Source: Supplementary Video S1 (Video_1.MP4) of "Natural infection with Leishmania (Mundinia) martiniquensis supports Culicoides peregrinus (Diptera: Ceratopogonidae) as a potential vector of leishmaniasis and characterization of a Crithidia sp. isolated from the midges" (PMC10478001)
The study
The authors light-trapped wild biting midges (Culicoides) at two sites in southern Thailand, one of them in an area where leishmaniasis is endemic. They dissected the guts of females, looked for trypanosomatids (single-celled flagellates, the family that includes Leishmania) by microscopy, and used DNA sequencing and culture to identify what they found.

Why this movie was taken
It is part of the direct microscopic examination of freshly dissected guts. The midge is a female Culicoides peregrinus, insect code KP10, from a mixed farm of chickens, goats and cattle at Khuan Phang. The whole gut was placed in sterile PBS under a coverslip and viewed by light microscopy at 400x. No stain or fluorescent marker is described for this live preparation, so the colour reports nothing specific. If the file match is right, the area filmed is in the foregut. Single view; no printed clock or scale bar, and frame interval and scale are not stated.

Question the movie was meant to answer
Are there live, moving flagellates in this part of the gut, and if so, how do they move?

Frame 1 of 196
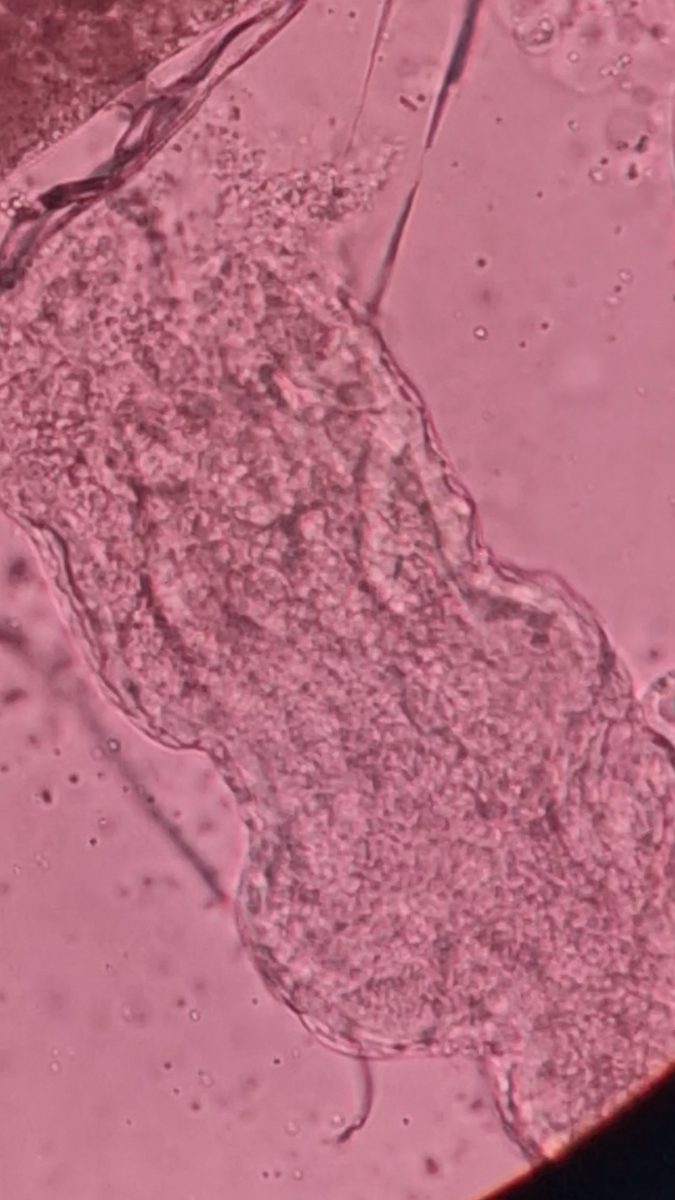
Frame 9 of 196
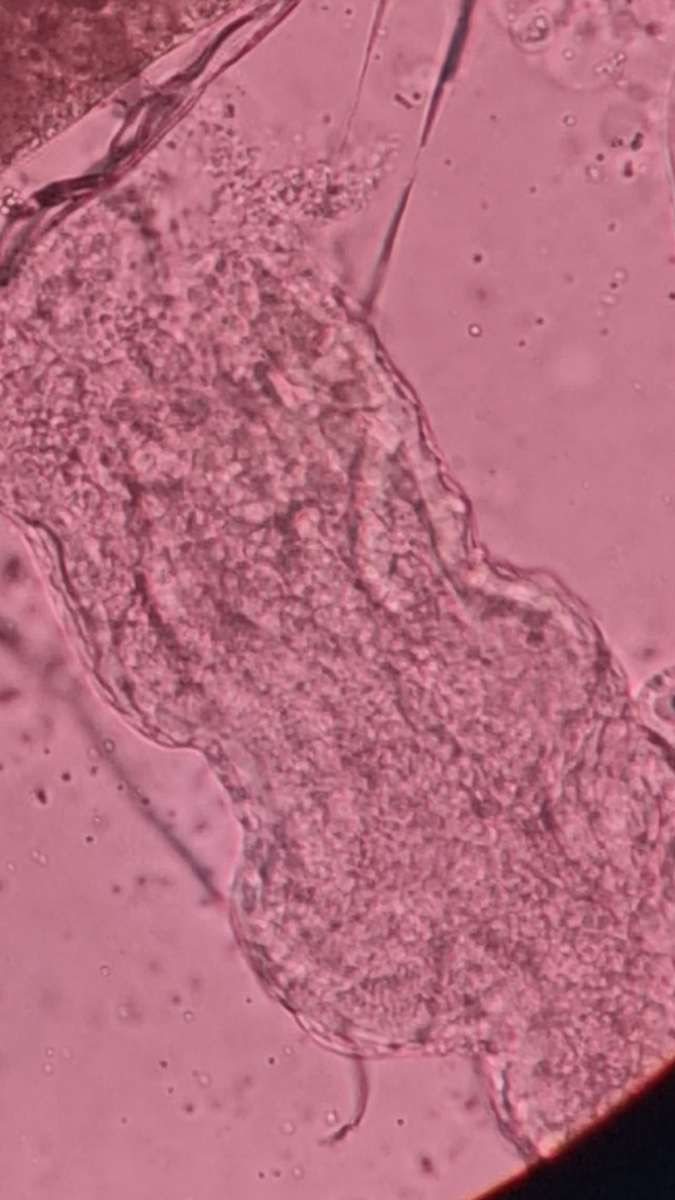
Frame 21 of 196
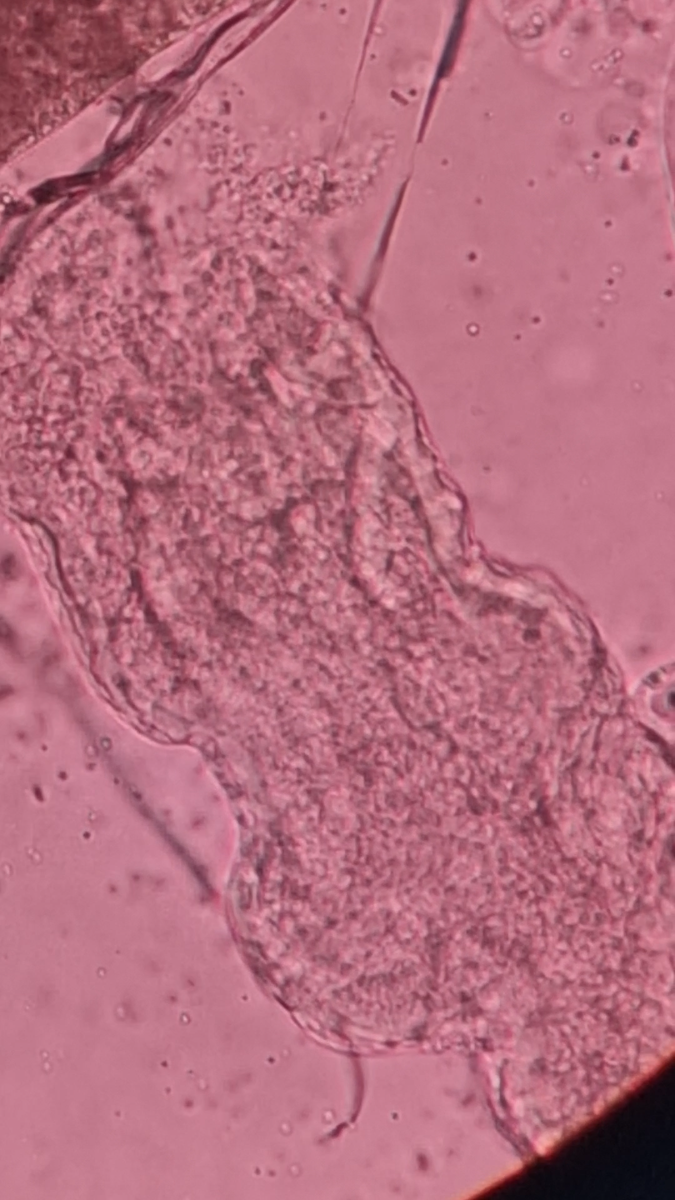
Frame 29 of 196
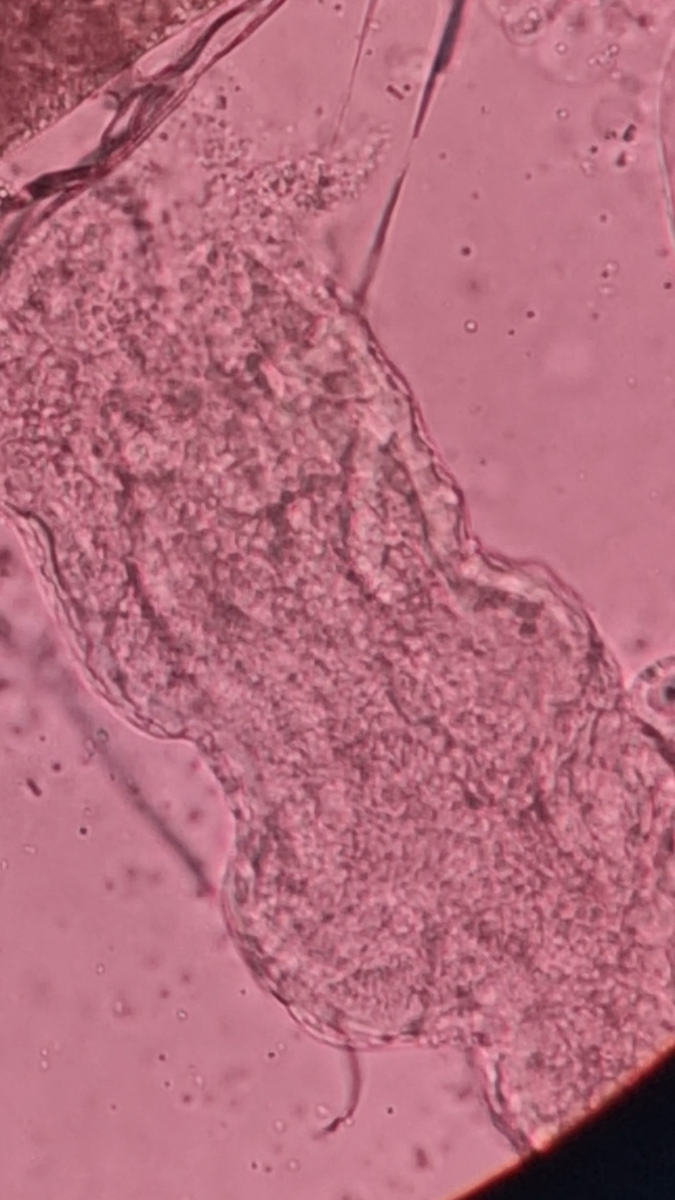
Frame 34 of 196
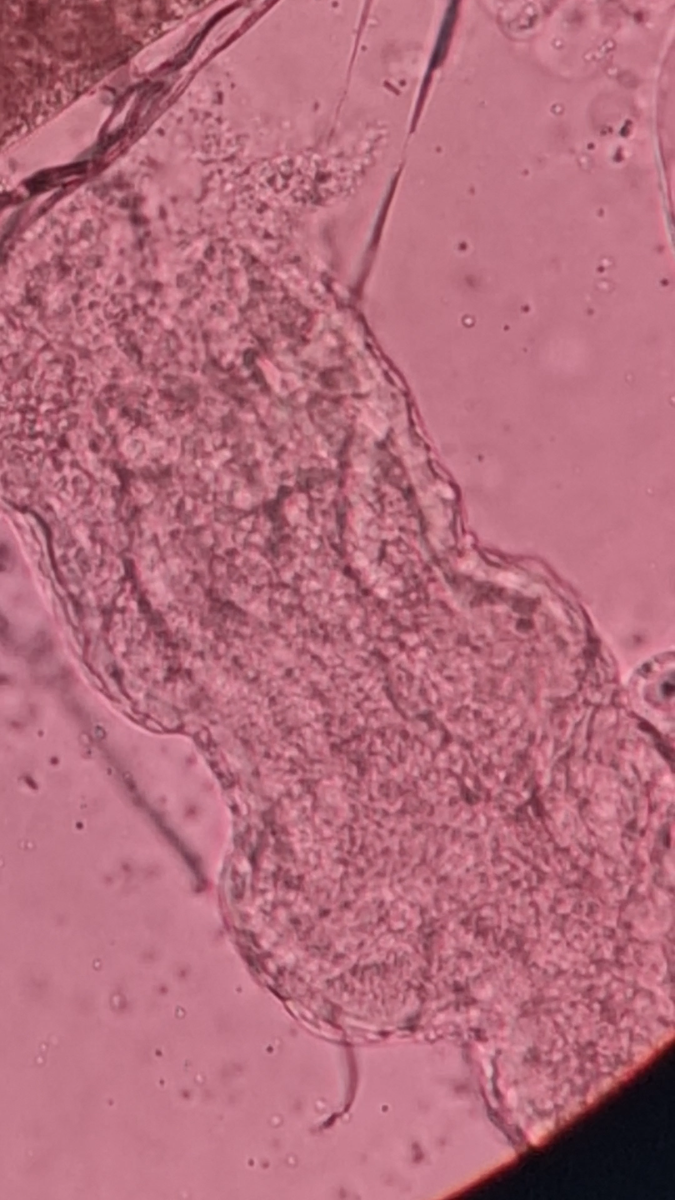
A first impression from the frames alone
Persistent motion confined to separate, fixed-outline pockets in an otherwise motionless gut. In the frames, grains and short dark lines inside these pockets rearrange in every interval, while the bordering bodies and folds keep their places. The notes estimate usually three to ten times more change there than in nearby gut, so a shift of view or focus does not explain it. Trypanosomatids in insect guts can be crowded or attached and beat without travelling, so living flagellates in small spaces are a reasonable inference. Dying gut cells in saline can also swell, and their granules then dance by thermal motion. The per-frame steps are no larger than those of lifeless specks in the saline, and no flagellum or single bending body can be followed. If these are flagellates, they occupy several isolated niches instead of a free-swimming lumen population.

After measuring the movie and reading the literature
Motion in a midge gut confined to pockets
In a dissected biting-midge gut almost everything is still except a few tiny pockets; in one of them small dark bodies shift and change shape, which could be a few live flagellates in trapped spaces, but the movie cannot prove it.

The test that would settle this, filming after killing the preparation or in an uninfected midge, does not exist in this paper. The movie shows one gut, and what can be said is limited to that.

The first reader saw motion only in small pockets. After removing hand shake and re-registering each patch, the pockets are real. The rounded area beside the pale fold (A) and its neighbour (A2) change about 3-16 times faster per frame than similarly textured gut, independently of camera shake. Less than 1% of the gut outline changes this strongly, in four patches, and the median of 86 gut tiles holds no transient dark body.

The cause is less sure. A is a rounded, grain-filled area whose outline shifts and whose grains jitter without persistence; granules in a damaged cell, dancing thermally, would do. In A2 dark bodies slide over fixed bright spots. One crosses about 20 pixels in ten frames, lengthens and looks hooked. Elongated bodies appear in eight episodes in A2, three in A, none in two slow pockets or five controls. This favours living, bending cells, though merging grains or a shifting edge could copy it.

Speed is weaker evidence than I first thought. With one detector for all, 4 of 8-9 tracks in A2 move more than 6 pixels in eight frames, 8 of 22 in A, and 30 of 229 among saline specks. The pockets are richer in fast tracks, but some lifeless specks are as fast and A2 has few tracks. The hindgut movie of the same midge also shows patches, with 11 of 17 fast tracks against 0 of 4 in a still patch, so the pattern is not special to the foregut.

The authors report typical promastigote movement in this foregut, and L. martiniquensis and Crithidia DNA in the sample. Their Figure 1C marks the same gut; one arrowhead falls between A and A2, but the overall match of arrowheads to activity is modest. No flagellum is resolved, and the 26-34 Hz beat known for L. mexicana would be missed at ordinary video rates.

I put a few live motile cells in A2 at about 55%, granule motion at 35%. Patchy crowding at the anterior gut is known from laboratory-infected Culicoides. What is left as new is small: most content filmed here is still, so the movie alone supports at most a few live cells, not a broadly motile population.

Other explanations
1. Thermal dance of granules in swollen or dying gut cells: about 35%. For: A is a rounded grain-filled area; decorrelation rises sub-linearly (exponent 0.72 in A, 0.81-0.86 in slow pockets); velocity autocorrelation in A is negative (-0.13); slow pocket (520,820) has 0 of 8 fast tracks and slow2 2 of 7 at the middle threshold, though 7 of 19 and 4 of 12 at the loosest. Against, for A2 only: elongated, apparently hooking bodies and a higher share of fast tracks. A also has fast tracks (8 of 22), but crowded grains can be mislinked there. 
2. Fluid sloshing through a gap, carrying debris: about 7%. Could give runs; a rigid rod tumbling could mimic lengthening, less easily the hook. 
3. Motile bacteria or other microbes: about 3%; not excluded without scale. 
4. Focus, shake or compression artefact: under 2%, since similarly textured patches are quiet.

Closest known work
Nearest: PMC10478001 (source; passages opened): same gut, same reading of live Leishmania. Left as new: only that motion is confined to a few patches and most content is still, with counts. 
PMC8221790 (passages opened): L. martiniquensis and other Mundinia in experimentally infected Culicoides sonorensis colonise the stomodeal valve; some females had the midgut free of parasites apart from the cardia packed with haptomonads. Same: patchy crowding at the anterior gut. Differs: laboratory infections; no motion map in the passages read. 
PMC6333917 (passages opened): L. mexicana promastigotes, about 10 um body, 26-34 Hz beat between coverslips; used for what video could resolve. 
PMC6615630 (abstract opening only): directional motility required for sand fly infection. 
PMC9229786 (abstract opening only): attached Crithidia haptomonads in bee hindgut. 
Falcao de Oliveira 2017, the authors' comparison for movement, was not found.

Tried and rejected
Global shake and focus as cause: rejected. Beat-frequency peak: none clear in A or slow pockets, an untested weak bump in A2. Scale from the curved field edge: uninformative (radius 1362 +/- 1484 px). Velocity persistence: near zero or negative in the pockets, apart from a weak 0.18 at one setting in slow2. Mean-square displacement in pockets: dominated by static texture, replaced by median-subtracted tracking. My earlier window-by-window comparison (A2 median 5.3 px in 8 frames against 1.3 and 2.2 px for specks) used different detectors and overlapping windows; the per-track comparison in a check narrows the gap and replaces it. The shuffled-frame null in a check gave no tracks at all, so it shows only that tracks are not random linking. The first full decorrelation attempt returned nothing, rerun in checks.

